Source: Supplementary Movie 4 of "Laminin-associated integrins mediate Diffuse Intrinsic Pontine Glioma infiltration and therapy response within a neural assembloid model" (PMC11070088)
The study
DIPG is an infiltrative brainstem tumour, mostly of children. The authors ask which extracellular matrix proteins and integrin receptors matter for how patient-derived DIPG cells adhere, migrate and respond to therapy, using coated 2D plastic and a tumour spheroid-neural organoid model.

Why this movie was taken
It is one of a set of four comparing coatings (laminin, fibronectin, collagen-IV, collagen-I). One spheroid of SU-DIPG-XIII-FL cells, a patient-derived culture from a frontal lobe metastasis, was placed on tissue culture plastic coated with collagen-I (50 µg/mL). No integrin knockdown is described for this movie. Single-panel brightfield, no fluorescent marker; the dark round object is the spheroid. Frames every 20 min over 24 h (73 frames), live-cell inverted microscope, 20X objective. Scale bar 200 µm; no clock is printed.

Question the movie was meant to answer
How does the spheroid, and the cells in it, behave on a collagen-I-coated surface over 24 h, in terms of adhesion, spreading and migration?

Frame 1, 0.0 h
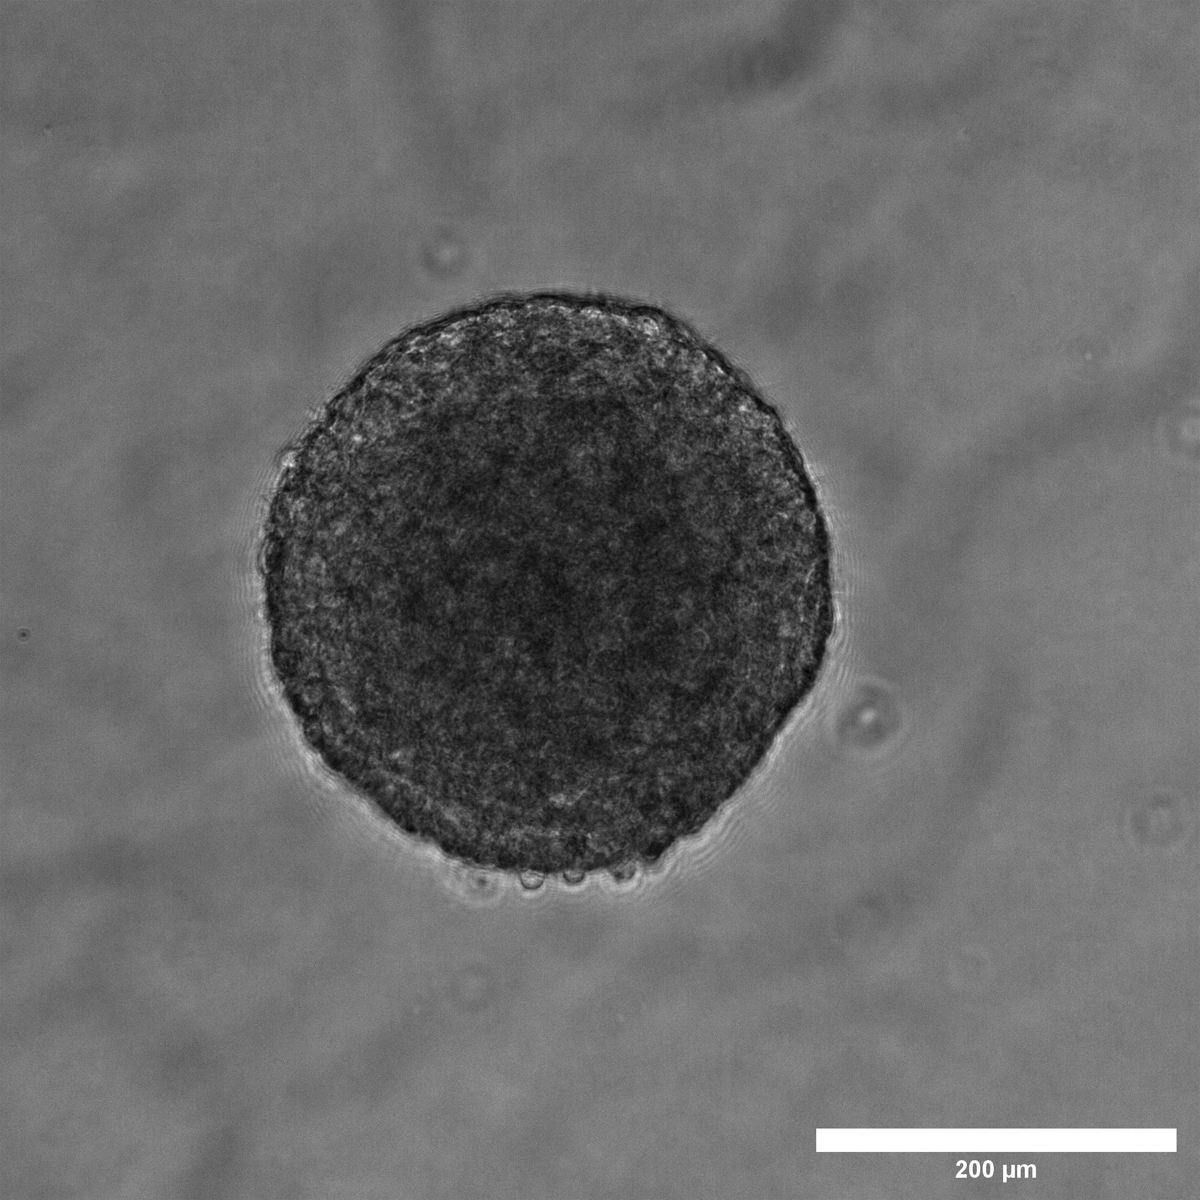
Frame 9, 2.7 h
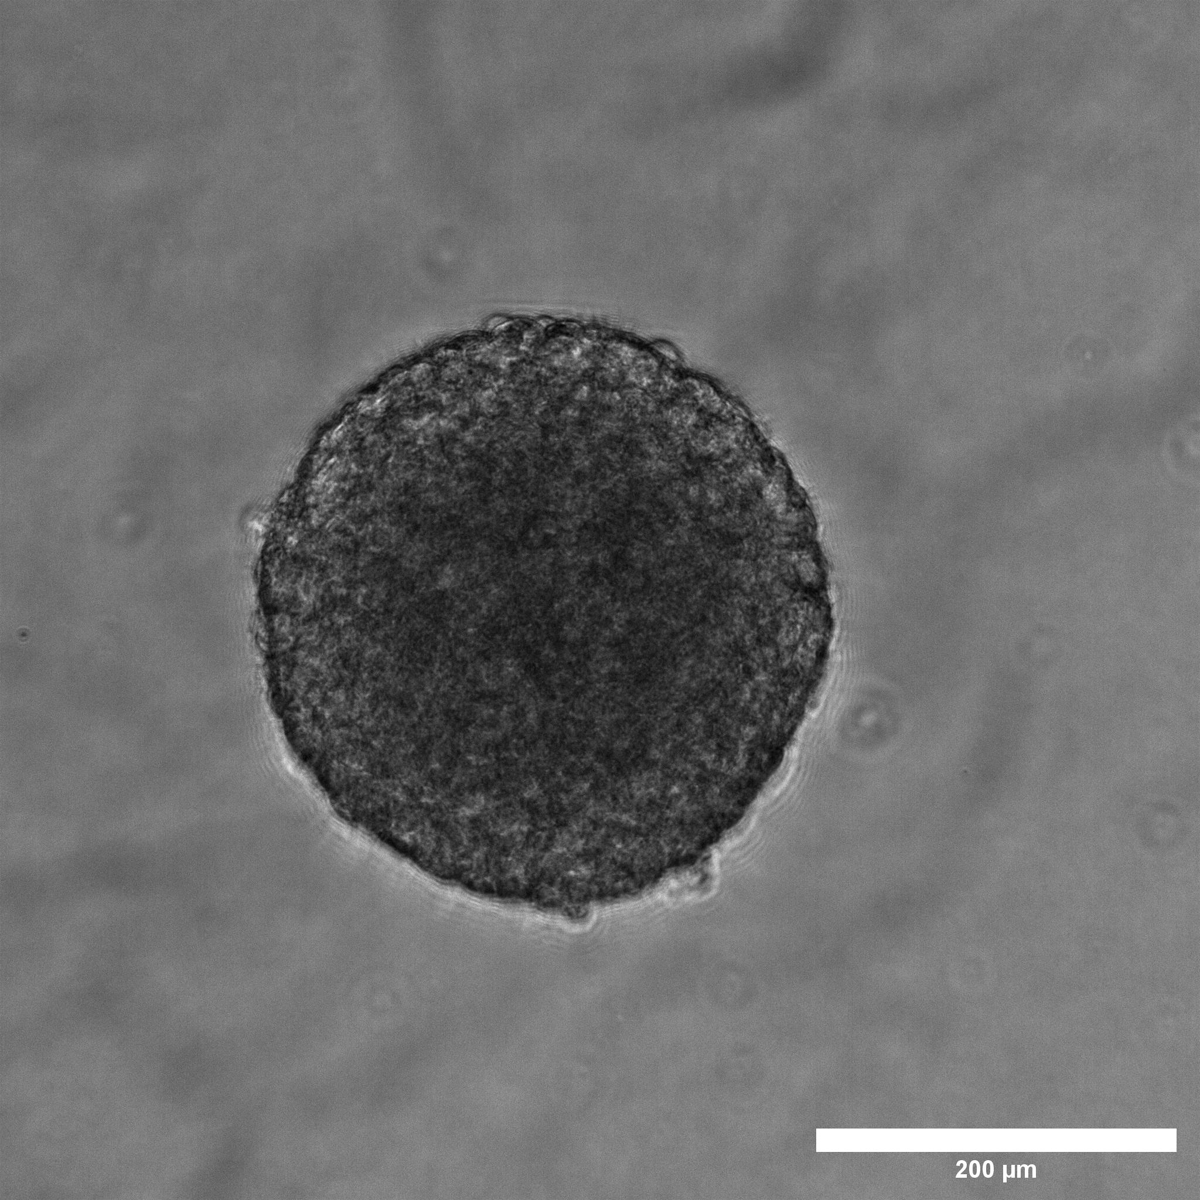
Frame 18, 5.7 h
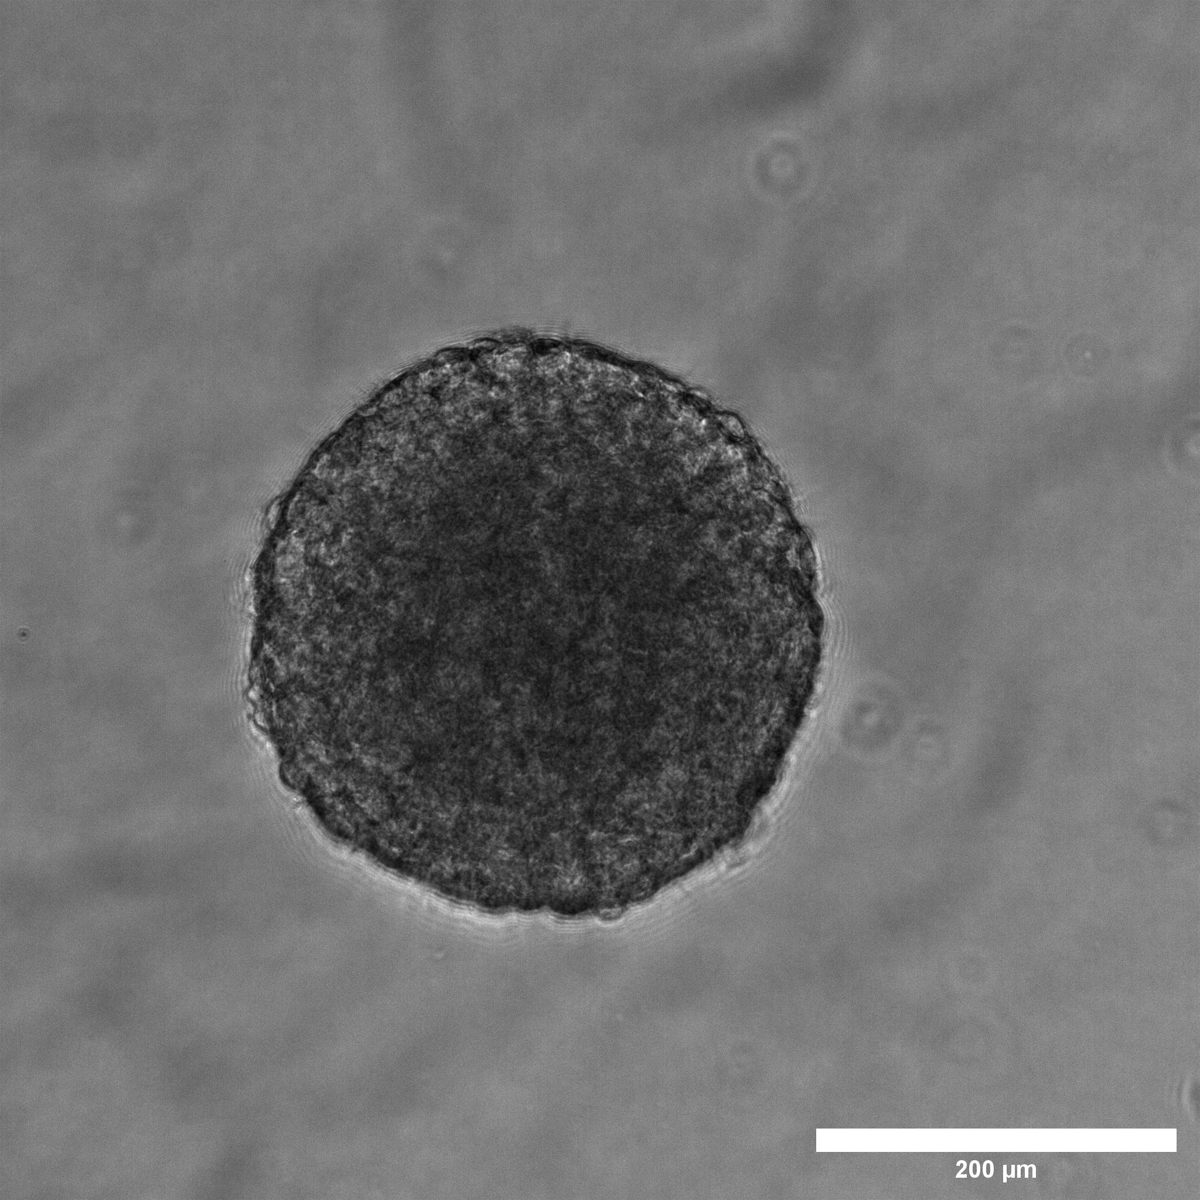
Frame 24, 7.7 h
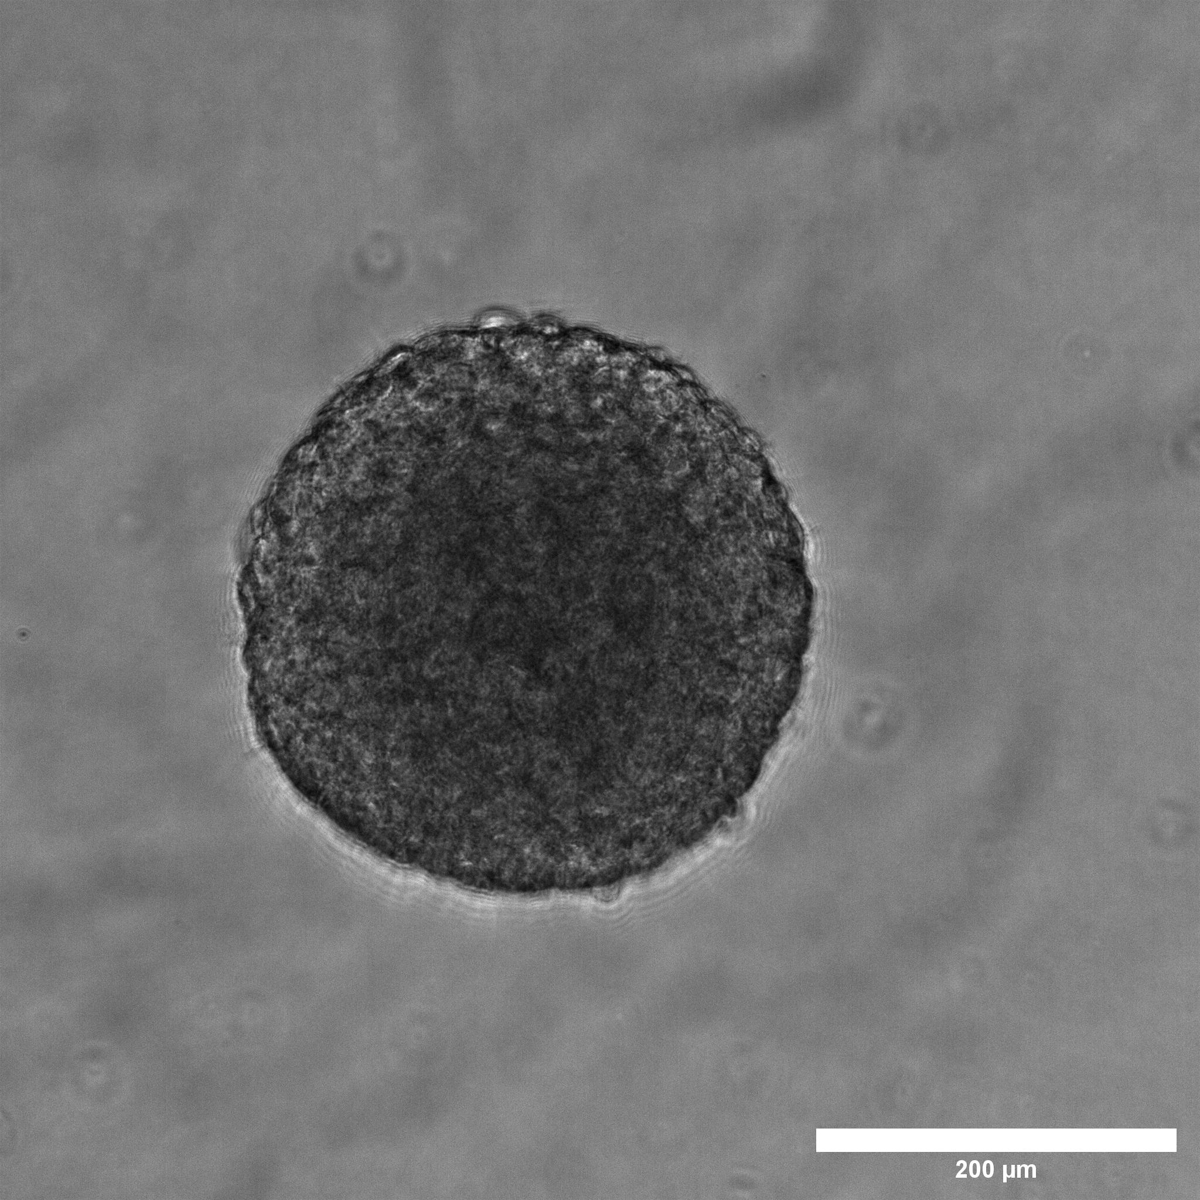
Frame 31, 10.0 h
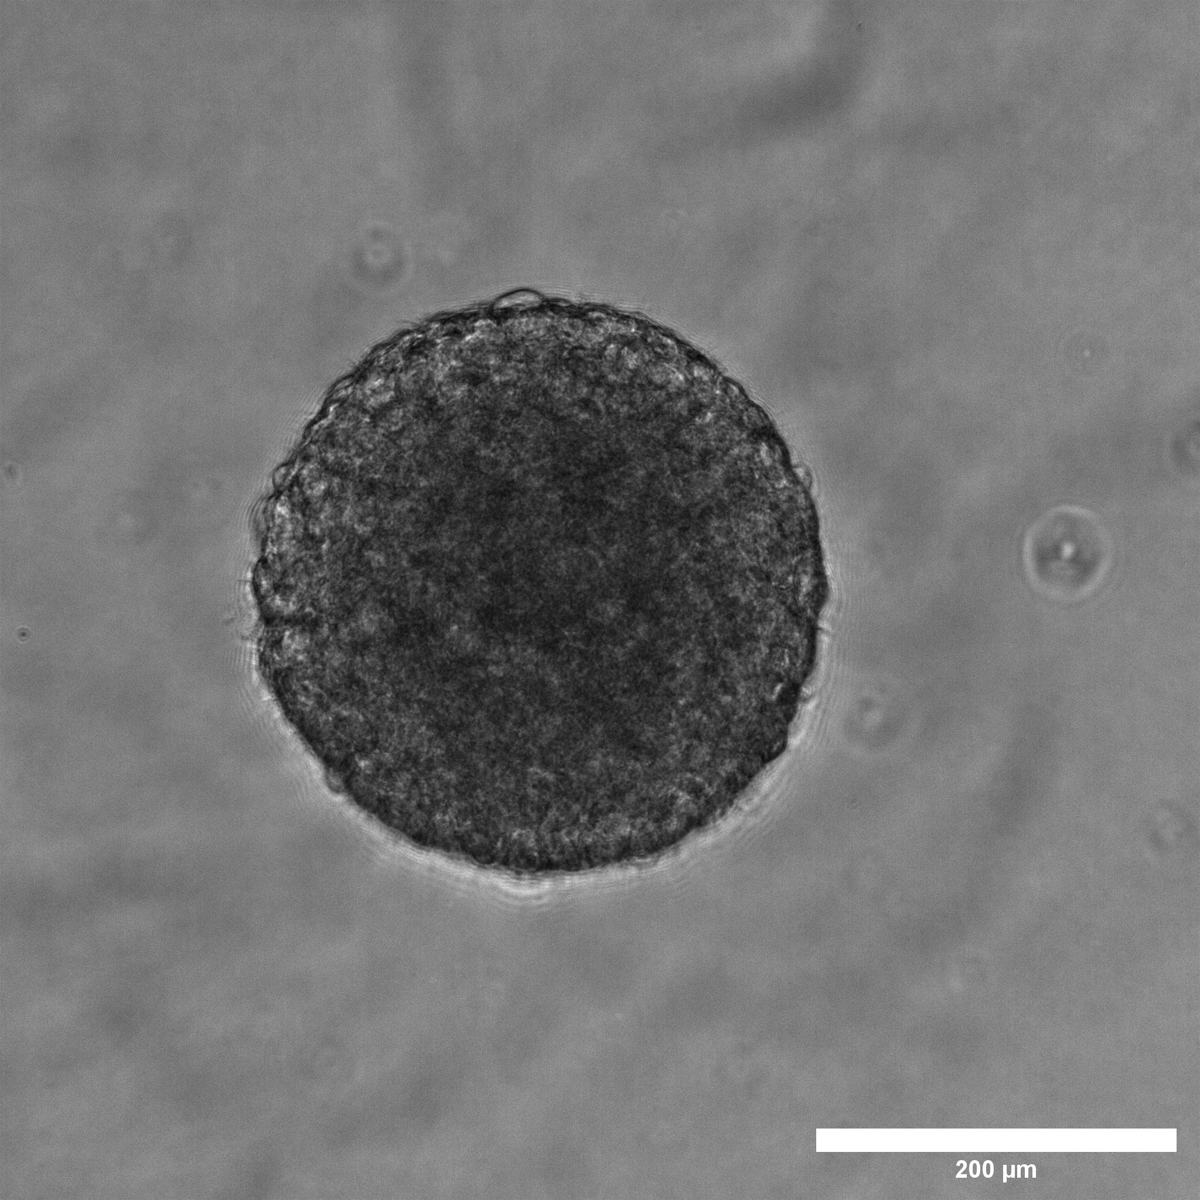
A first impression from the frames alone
An unanchored glioma spheroid turns in one net sense, then switches to back-and-forth swings at about 19 h. Seen: the cell texture and marginal bodies turn the same way for most of the movie (notes: about 33 degrees by 13.0 h, a further 36 degrees by 19.0 h). Net progress then stops and swings follow, including roughly 11 degrees forward and 6 degrees back between 20.7 and 23.7 h. A turn that is faster from 13 to 19 h and then loses its bias is not expected of an inert ball on a flat surface in still medium. Established: migrating cells can rotate mammary spheroids embedded in matrix. Inference: a persistent bias in weak basal traction could drive this turn and later become balanced or tethered. Passive torque from moving medium is a serious rival.

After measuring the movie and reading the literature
Loose tumour ball slowly turns about 70 degrees
One ball of childhood brain-tumour cells that did not spread on collagen-coated plastic turned as a solid body by about 70 degrees in a day, more than estimated heat jiggling would give, but whether the cells or the moving medium turned it is untested, and the stop at 19 hours could be chance.

The tests that would decide the cause, fixed spheroids or beads in the same plate, an inhibitor, and replicate collagen-I spheroids, are absent. What follows is one spheroid.

It never spreads, yet its texture turns counterclockwise as a rigid body. Three concentric bands give 69-72 degrees in 24 h and a patch-flow fit agrees. The first reader's 33 and 36 degrees are reproduced, as is the late swing of about 11 degrees forward and 6 back. Longer-lag chains and a synthetic rotation validate the method.

The switch at 19 h is weak. Net turning is about 70 degrees before it and about 1 after it, and swings grow, but steps are nearly independent. A search over break points picks 19 h with p=0.27, and so flat a five-hour stretch arises in 38% of simulations from the same steps. The growth of the swings (p about 0.01) was tested at a split chosen after seeing the data. The stop repeats in 0 of 4 measurable other movies.

An estimate of thermal rotation gives 0.7 degrees per frame and 6 per day; the spheroid shows 1.9 and about 70, while its translation is near the thermal estimate. It is loose, and something applies a non-thermal torque.

Among the other movies, 2 of 5 show a clear turn: ITG-alpha6 knockdown, 94 degrees, and ITG-beta1 knockdown, 36, on laminin plus fibronectin. Collagen-IV nets 3 degrees although debris drifts around it, fibronectin about 9, and laminin cannot be measured. The knockdown spheroids also translate well above thermal, as general agitation or crawling would give.

Moving medium is nearly as likely as the cells. A floating body moved up to 178 um in 20 min, yet it circled clockwise while the spheroid crept counterclockwise. That argues against one simple swirl, but the body held a near-constant distance from the spheroid and may not trace free flow. All three clear turners share one sense (chance 0.25), and beta1 knockdown does not stop turning; both count against contact traction. I put cell-generated torque at 48% and passive agitation at 46%.

The paper reports non-adhesion on collagen and walking on fibronectin; I found no rotation in its searched text, Fig. 1 or the supplement legends. The images of Figs S3 and S8 were not opened. Rotating aggregates and embedded rotating spheroids are known. What remains is a measured slow spin of one loose glioma spheroid: at most a new case of a known kind.

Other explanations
1. Passive agitation, i.e. stage moves, convection or swirl (about 46%). For: the floater moved up to 178 um in 20 min; 74% of collagen-IV debris detections have no partner within 3.4 um in the next frame (nearest-neighbour count, so includes misdetections); white step noise; 3 of 3 clear turners counterclockwise (chance 0.25); knockdown spheroids translate above thermal. Against: the floater went about 120 deg clockwise between 9 and 12 h while the spheroid turned about 7 deg counterclockwise; the collagen-IV spheroid in drifting debris nets 3 deg with step SD 1.2 against 1.0 thermal; no step correlation between movies (rotation |r| <= 0.12), though a shared run is not known. Not tested: stage path, well position, medium flow at spheroid height.
2. Thermal rotation alone (<1%): net is about 12 thermal SDs. It suffices for the collagen-IV spheroid and, roughly, the fibronectin one.
3. Tethering at 19 h ending the turn (about 10%, compatible with 1 or with cell driving): for, the plateau; against, step SD rises rather than falls and change-point p=0.27.
4. Measurement artefact (about 1%): background bands do not rotate; three bands and two methods agree.
5. Rolling rather than spinning: a tilt-like term of about 9-11 deg per axis, poorly constrained, smaller than the spin. Some out-of-plane turning is therefore possible.
Percentages for 1 and the leading reading exclude mixtures of the two (about 5%).

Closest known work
Nearest opened: PMC13248798: cell-microgel aggregates on plates translate and rotate, driven by cell adhesion and migration, with 'localized oscillatory rotation' from cells not on the substrate. Same: cell-driven rotation of free aggregates on a flat surface. Differs: microgel hybrids growing by aggregation, not pre-formed glioma spheroids.
PMC10039078 (opened): MCF10A spheroids embedded in collagen/Matrigel show stochastic but persistent global rotations. Differs: embedded, epithelial.
PMC11070088 (source, opened): whole-spheroid walking on fibronectin; translation, not spin.
PMC9943890 and PMC12714399 (not opened, search openings only): rotation of adherent T84 colonies; rotational against invasive epithelial migration.
Left as new: only the measured slow spin of one loose glioma spheroid on collagen-I, cause untested. Searches covered titles and abstracts only, so absence is not shown.

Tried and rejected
Change-point scan with permutation: 19 h stop not significant. Correlation of spin with translation: r -0.03 and 0.17, none. Step correlation between movies: none. Rolling without slip: tilt term weakly related to translation (r 0.17, 0.20). Beta1-dependent traction as the driver: not supported, the beta1 knockdown still turns (36 deg; t p=0.07, and step independence is only approximate). Alpha6 p=0.003 is overstated since its steps are positively autocorrelated (0.11-0.27). Collagen-IV as a purely thermal control: rotation fits, but its translation is persistent (autocorrelation 0.31, 0.53), so slow drift or partial contact is likely. Background patch registration was contaminated by the spheroid (false offsets to 68 px) and is discarded. Laminin movie: peak 0.08, below its null 0.09, not measurable. Floater tracking without a guide failed and was redone with guided positions (scores about 0.6 for frames 28-36). Its near-constant 284-291 um distance from the spheroid centre in frames 29-35 is unexplained, so it is a poor tracer of free flow.

